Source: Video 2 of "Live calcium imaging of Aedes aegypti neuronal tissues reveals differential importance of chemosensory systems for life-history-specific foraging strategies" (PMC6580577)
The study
The authors made Aedes aegypti mosquitoes that express the calcium indicator GCaMP6s throughout the body, under the polyubiquitin promoter, and use them to image calcium in nerve and muscle tissues of adults and larvae given chemical stimuli.

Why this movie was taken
It is part of the first tests of the reporter in adult sensory organs. It shows the antenna of an adult female with GCaMP6s in an otherwise wild-type background. Green is GCaMP6s, brighter when calcium rises; the grey image appears to be transmitted light. Single view, Leica SP5 confocal, 10x. Adults were chilled on ice, laid on their side on double-sided tape, and the antennae and proboscis were brushed onto the tape. The paper calls the joints between antennal segments nodes and the stretches between them internodes. Adults in these tests were stimulated with CO2; recordings had at least 15 s without stimulation, then about 35 s more. The stimulus time is not marked in the frames shown, and no clock or scale bar is visible.

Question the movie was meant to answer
Does the calcium signal in the adult antenna change during the recording, and if so where and when?

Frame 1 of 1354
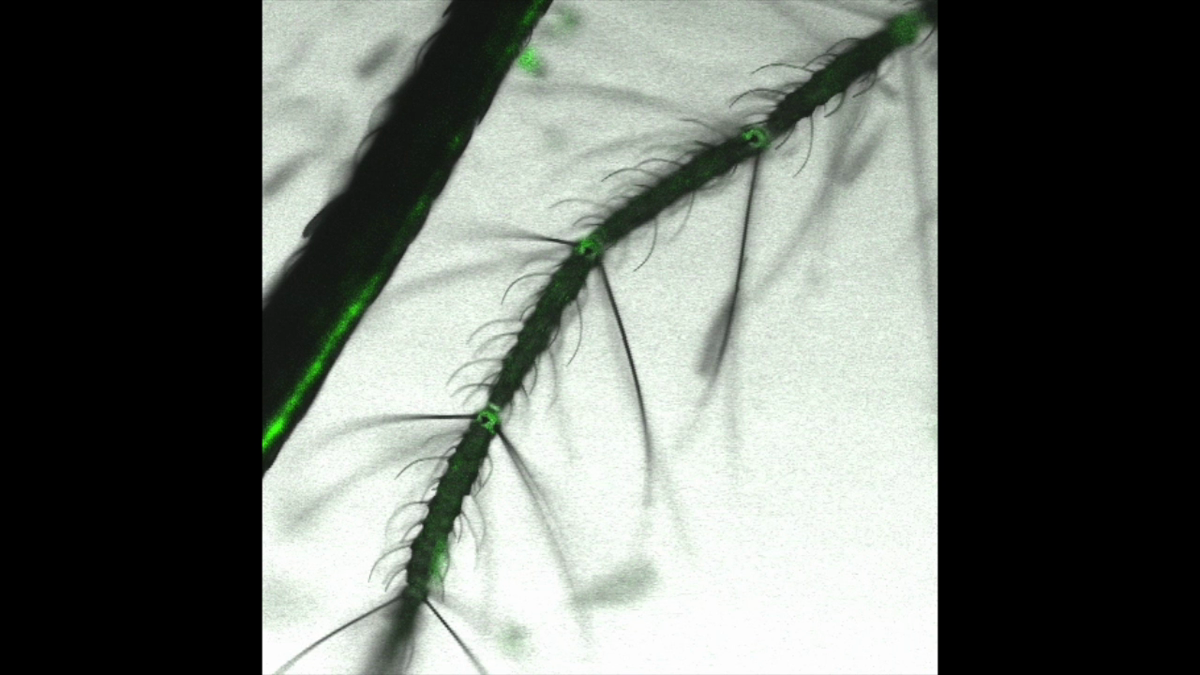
The antenna of this female is a jointed sensory organ. Its long bristles, the mechanosensory and contact-sensing sensilla chaetica, arise in whorls at the nodes, while the shorter curved hairs along the internodes are probably mostly olfactory sensilla trichodea. In mosquitoes generally, neurons beneath these hairs send axons down the antennal nerves to the brain, and each neuron sits among support cells and epidermis, bathed in hemolymph. The thick, scaly, opaque appendage alongside is probably the proboscis.

Because the polyubiquitin promoter drives GCaMP6s in many cell types, a calcium rise could come from neurons, support cells or epidermis. The test is whether any of them respond during a recording that includes CO2, which Aedes detects chiefly with maxillary palp neurons, so a direct antennal response is not assured.

At the start, presumably before the stimulus, the internodes are dim, consistent with low resting calcium, although dark cuticle also hides signal. The nodes stand out as rings around what look like bristle sockets, with a brighter patch in one distal internode. A stronger streak runs along one side of the proboscis, perhaps muscle or nerve. Any of these could reflect higher calcium, more reporter, thinner cuticle or cuticular autofluorescence; only change over time can separate activity from such fixed differences.

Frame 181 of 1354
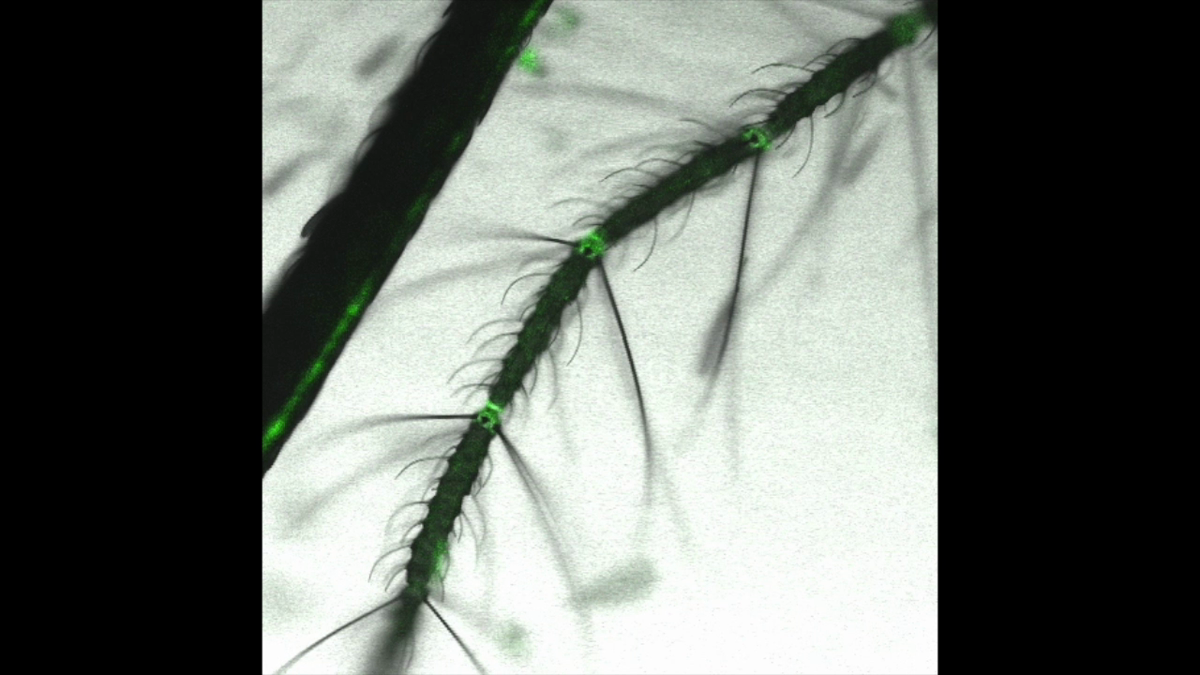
Cells at three neighbouring nodes of the antenna raise their calcium one after another, starting nearest the head. GCaMP6s first rises at the node on the head side of the middle node, by about half within two seconds and more than twofold in one sector of its socket ring, then eases. The middle node follows at about 5 seconds on an even time scale, gaining close to half. By the end, a narrow band across the next joint toward the tip is about 1.7 times its starting strength. The internodes barely change and the antenna does not shift, so drift, laser power or a whole-antenna rise cannot explain these local gains.

In insects generally the flagellum has no muscles [PMC5487433], so sensory neurons, socket and support cells or epidermis are the likely sources. All three rises precede the earliest expected CO2, suggesting spontaneous activity or a response to handling or warming. The step from node to node takes seconds, far too slow for nerve conduction.

The proboscis streak loses about a third of its strength at its bright end in the first second, then holds. That could be the tail of a muscle calcium rise that began before the recording.

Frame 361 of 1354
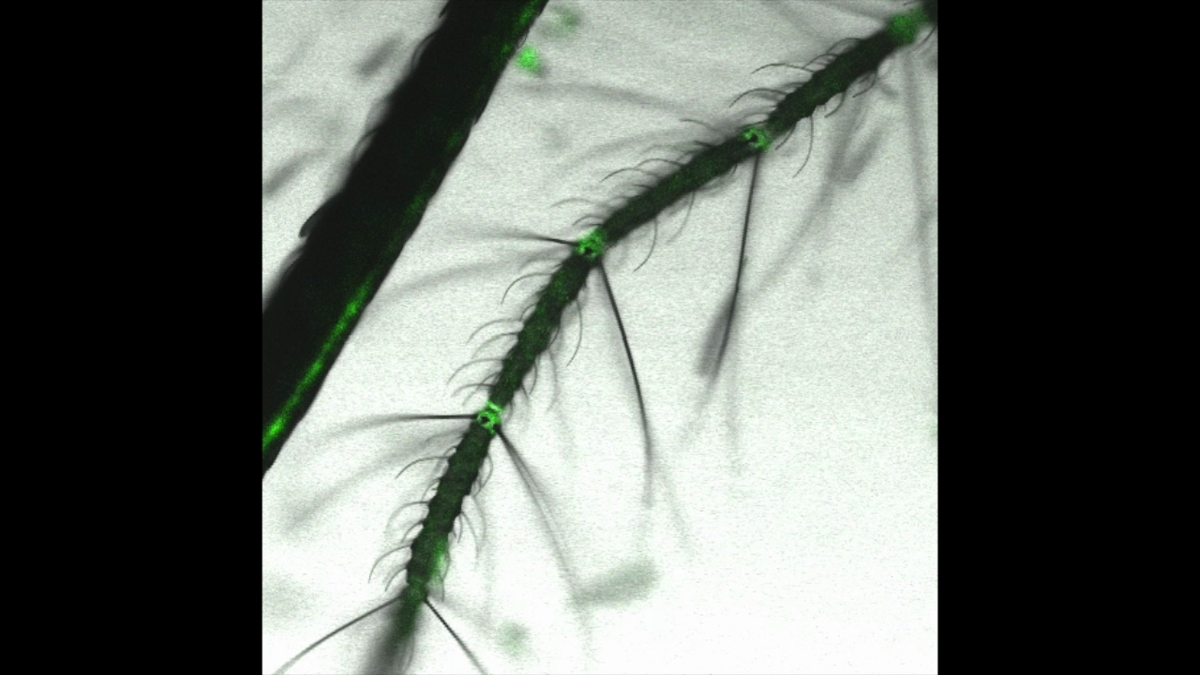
Cells at several antennal joints keep signalling on their own schedules rather than resting. GCaMP6s in the narrow band across the joint tipward of the middle node climbs further, to about twice its starting strength near 7 to 8 seconds on an even time scale, then slowly gives back part of the gain while the socket ring beside it brightens by about a quarter. The middle node holds most of its earlier rise, and the node on its head side eases toward baseline. The node past the bright internode patch begins a slow climb and is about half brighter by the end, while the node nearest the head gives a brief, small rise at about 9 to 10 seconds. The internodes and the bright patch stay level.

The antenna does not move, so the rises are best read as calcium in cells at each joint. Their slow course and separate timing suit support or epidermal cells, or repeated neuronal firing, better than one burst. The activity still precedes CO2, so spontaneous events are part of this antenna's baseline.

The proboscis streak only flickers, apart from a very small shift of the appendage at the end.

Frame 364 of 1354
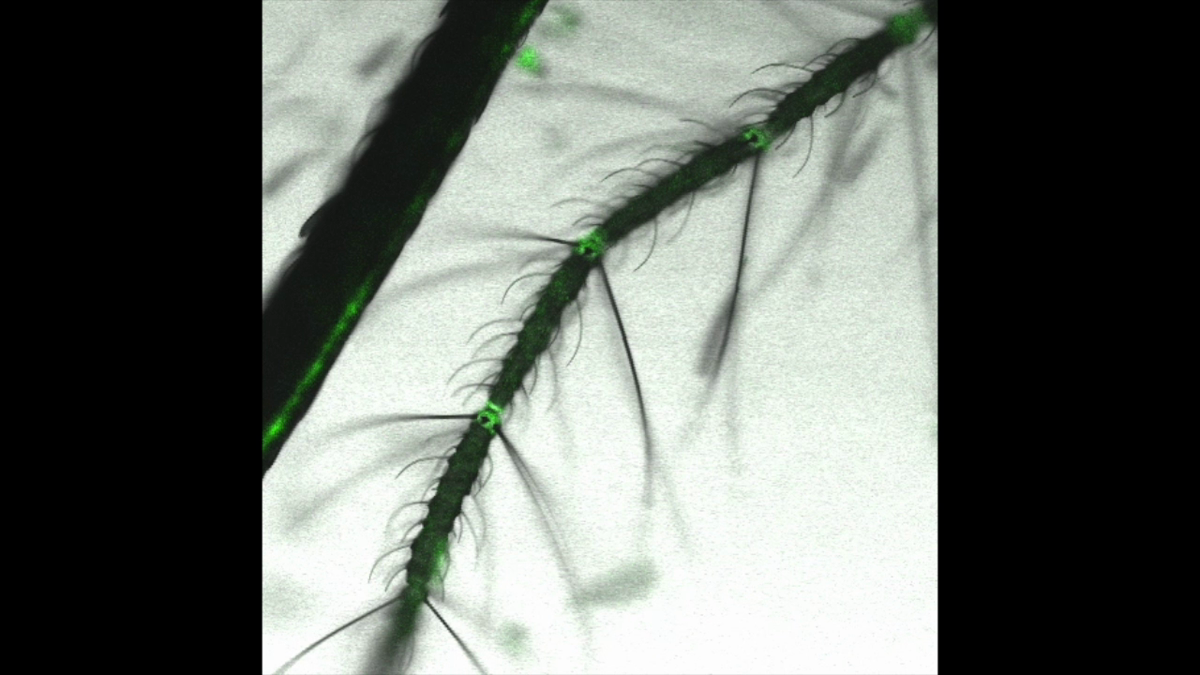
The antennal cells cannot show any calcium change here, because these frames repeat a single scan of the specimen. GCaMP6s is therefore the same throughout: the band and socket ring at the joint tipward of the middle node and the middle node itself remain raised, the internodes are dim, and the proboscis streak is at its usual level.

Each scan is held for about 23 frames, or roughly 0.85 seconds if the movie spans the whole recording evenly. Anything faster than that, such as a brief muscle twitch or single burst of firing, would be caught in one scan or missed. The unchanged picture is thus not evidence that the cells were quiet, only that no new sample was taken.

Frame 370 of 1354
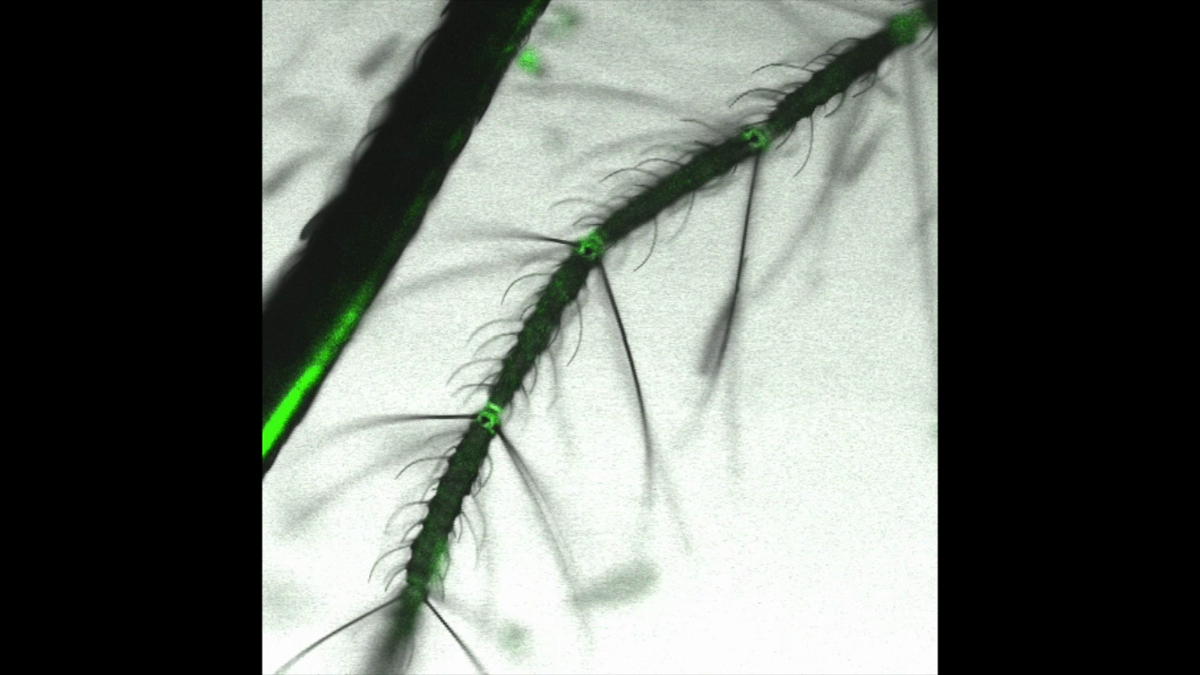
Tissue inside the presumed proboscis, most likely muscle, undergoes a strong calcium rise between one scan and the next. The GCaMP6s streak along the side facing the antenna brightens at least threefold at its bright end, saturates the display there and widens into a continuous band, fading along the appendage toward the head. Each scan is drawn line by line, so part of that gradient could be the rise developing during the scan.

An elongated band rising together suits muscle fibres releasing stored calcium to contract, though a nerve bundle remains possible. The appendage edge shifts by only a few per cent of its width, as a small contraction might cause, so movement alone is a poor explanation for so large a gain.

Over the same scan the antennal nodes and internodes hardly change, with only the slow climb at the node past the bright internode patch continuing, so neither laser power nor a body-wide calcium rise is responsible. On an even time scale the rise took no longer than one scan, about 0.85 seconds, near 13.6 seconds. It precedes the earliest expected CO2, which suggests spontaneous activity, but the stimulus is unmarked.

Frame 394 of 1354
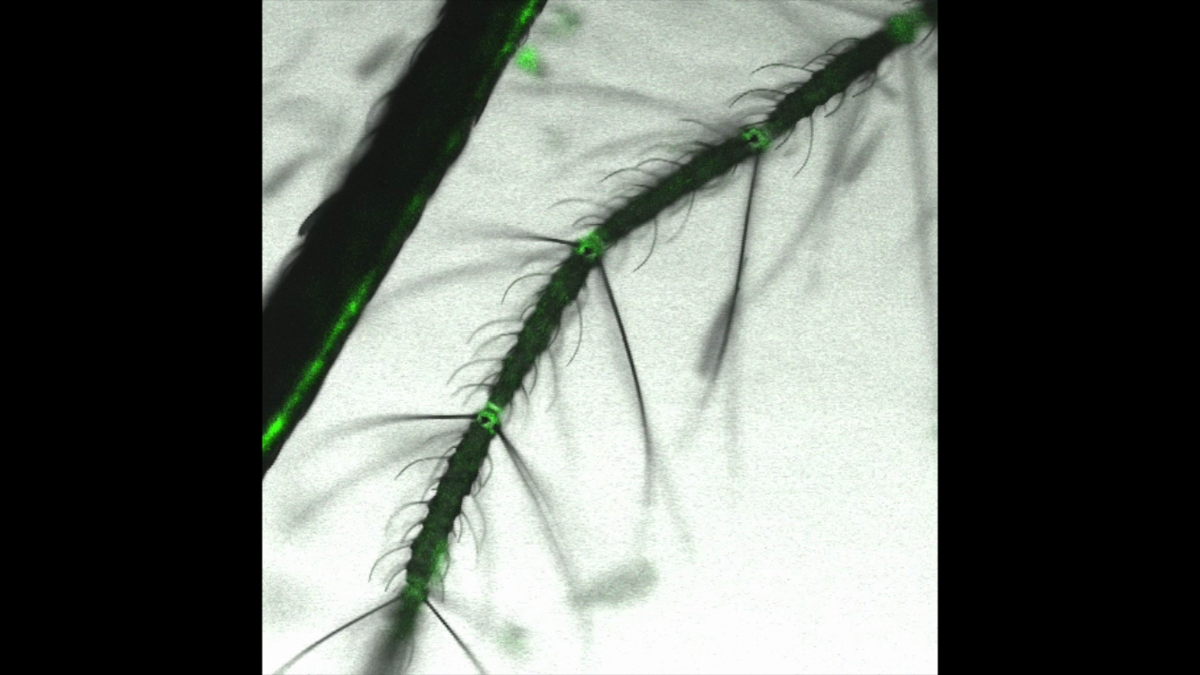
The proboscis tissue loses most of its calcium signal by the next scan, while the antenna keeps its own slower course. The bright GCaMP6s band is present in one scan only, and in the following one the streak is thin and beaded again, with its bright end still about 40 per cent above its earlier level.

On an even time scale the fall takes up to one scan, about 0.85 seconds, near 14.5 seconds. A short muscle twitch with calcium quickly pumped back into stores could fade this far in that time, and the incomplete return looks like the remaining tail. The appendage edge shifts slightly away from the antenna between the two scans, as relaxing muscle could cause. Tissue leaving the focal plane may add to the drop, but a large brightening and a residual signal favour a real calcium event.

In the antenna, the node past the bright internode patch goes on brightening, now about twice its starting level, while the other nodes and the internodes barely change. The nodes therefore do not share the proboscis event.

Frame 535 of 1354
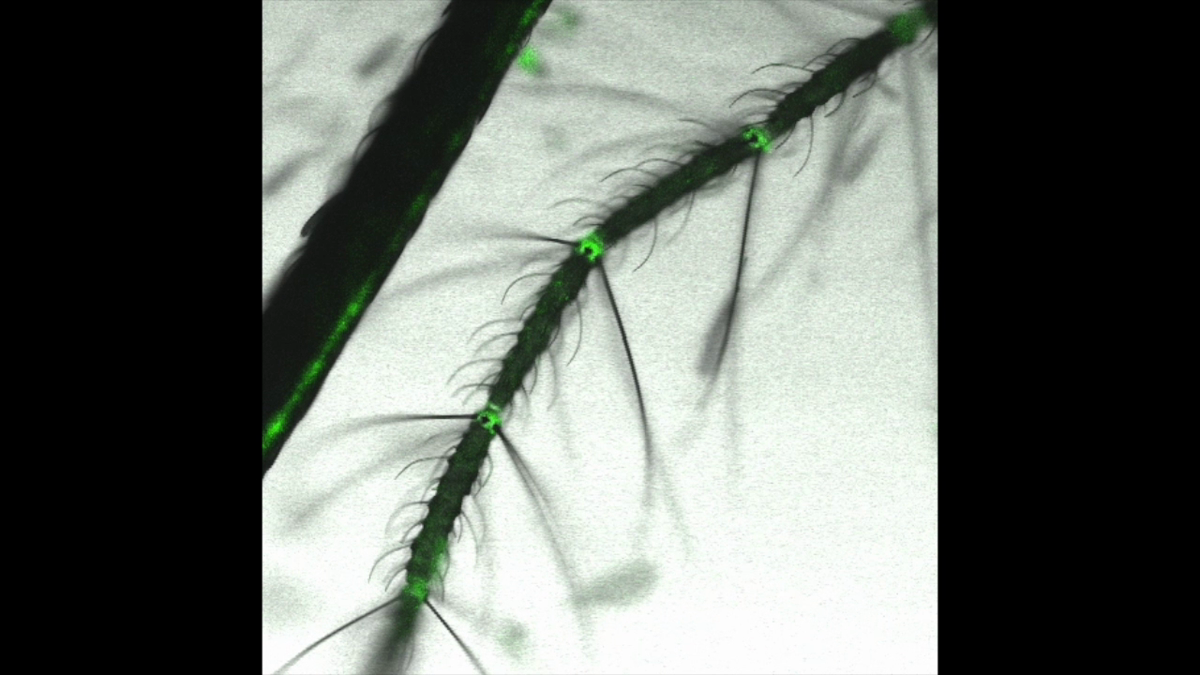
Cells at two neighbouring nodes raise their calcium together, and the rise lasts. GCaMP6s at the middle node and at the node on its head side steps up within about two scans, between roughly 16 and 18 seconds on an even time scale, then stays high. The gain is concentrated in one sector of each socket ring, about 2.5 times the starting level; on the head-side node this is the same sector that rose in the first two seconds, so the same cells seem to be signalling again. The node past the bright internode patch completes its slow climb, at about three times its starting level the largest change in the antenna. The band at the joint between it and the middle node keeps fading, while its socket ring gains slightly. The internodes stay level.

The antenna does not move, so refocusing is unlikely. The joint step falls just after CO2 could first be delivered, and a gas puff could excite touch neurons of the bristles as well as chemosensory ones. Since similar rises came earlier without it, spontaneous signalling in neurons, support cells or epidermis fits too.

The proboscis streak relaxes toward baseline over a few scans with no second flare.

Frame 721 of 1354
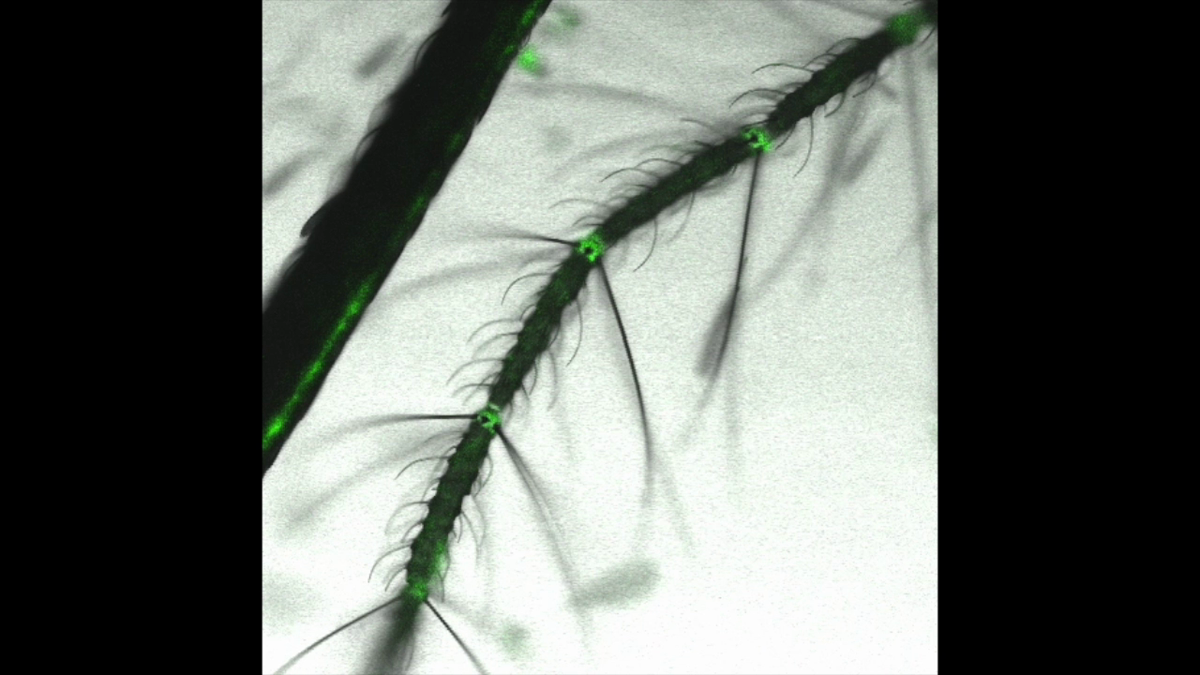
The antennal cells start no new calcium rise, but the raised joints begin to part ways. GCaMP6s at the node on the head side of the middle node stays at its plateau throughout. The middle node loses about a fifth of its signal over the first few seconds and then levels off. The node past the bright internode patch holds its high level to about 23 seconds on an even time scale and then declines steadily, and the band across the joint before it fades back to its starting strength. The internodes stay dim and no signal travels into them.

On that time scale this spans about 20 to 27 seconds. In other preparations GCaMP6s fades within a few seconds after a brief burst, so plateaus this long need continued firing or slow signalling in support or epidermal cells. The antenna does not shift, and each joint decays at its own time, which bleaching or a lasting change in focus would not produce.

The proboscis streak stays nearly steady, with no second surge. If CO2 has already arrived, its removal or adaptation could help explain the declines, but the stimulus is unmarked.

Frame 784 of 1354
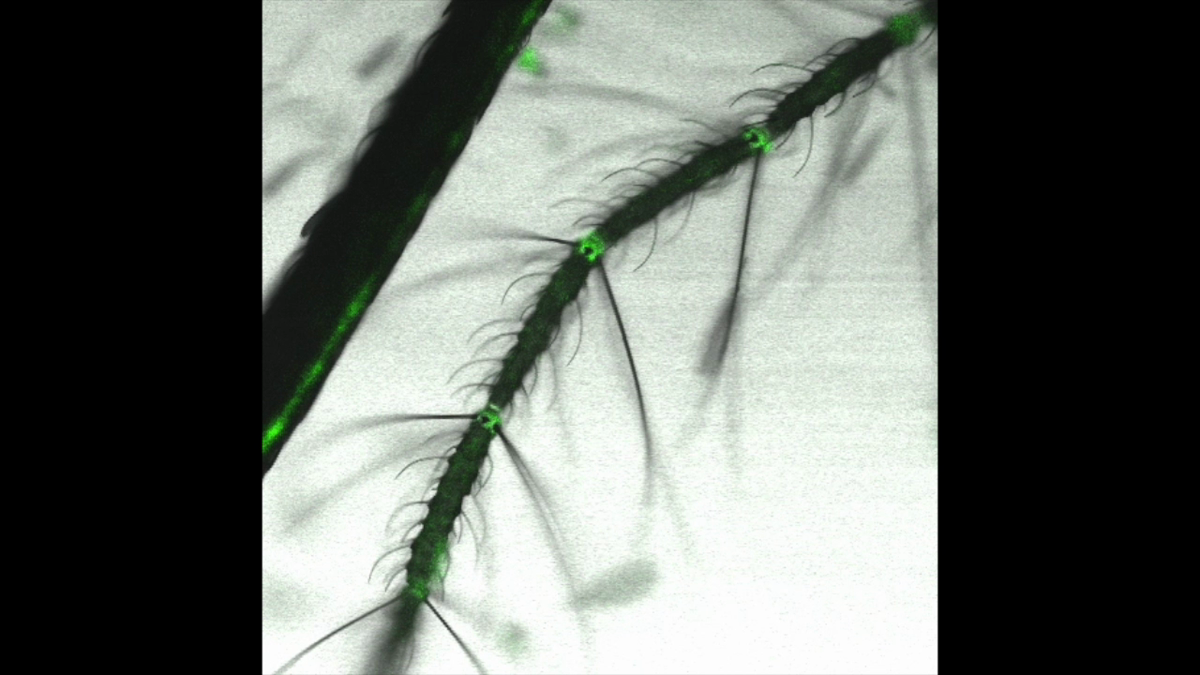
The antennal cells add no new response, while one joint continues to clear its calcium. GCaMP6s at the node past the bright internode patch falls by about 15 per cent over two scans, extending its decline. The middle node and the node on its head side keep their raised level, and the internodes and the bright patch do not change. The antenna and its bristles stay still. Faint banding appears in the transmitted-light background; it says nothing about calcium, though it may mark a disturbance of the setup.

The proboscis streak keeps its shape, with only a slight gain at its bright end and no repeat of the earlier surge.

On an even time scale this covers about 2 seconds, near 27 to 29 seconds, sampled by two scans. A strong, lasting response should have shown by then. If CO2 is already present, the visible cells are not adding one, though a weak or brief signal in a few neurons could be hidden by dark cuticle or fall between scans.

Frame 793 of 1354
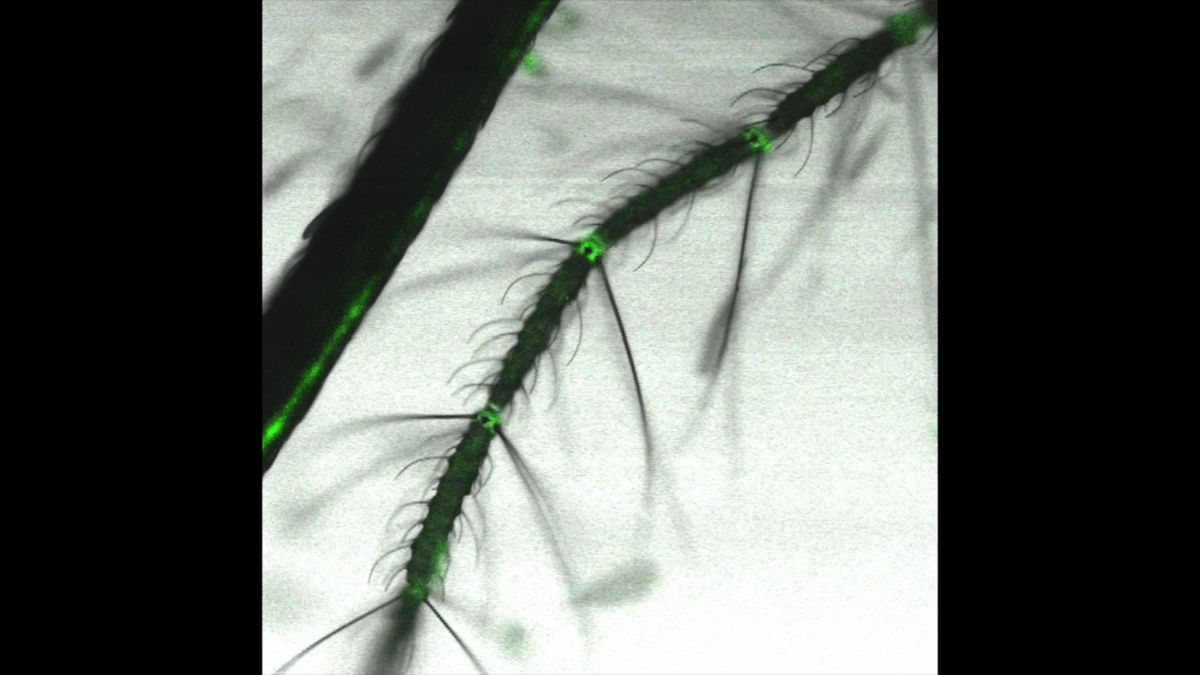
The proboscis shifts slightly toward the antenna, more at its head end than farther along, without a calcium surge. The displacement is larger than the one around the earlier flare, yet the GCaMP6s streak keeps nearly the same brightness and beaded shape. Movement of this kind is therefore not enough to make the tissue flare, which supports a real calcium rise in that earlier event. A small muscle contraction at the proboscis base or in the head could move it, as could passive settling on the tape.

In the antenna, which does not shift, GCaMP6s drops by roughly 10 to 15 per cent at the node on the head side of the middle node, at the node past the bright internode patch and in the socket ring between that node and the middle one. The middle node keeps its level and the internodes barely change. The fall comes in a single scan, with banding and a slight dimming of the transmitted light, so part of it may be optical; the difference between nodes suggests that some is calcium clearing.

On an even time scale this is one scan, about 0.85 seconds, near 29 seconds, with no sign of a new antennal response.

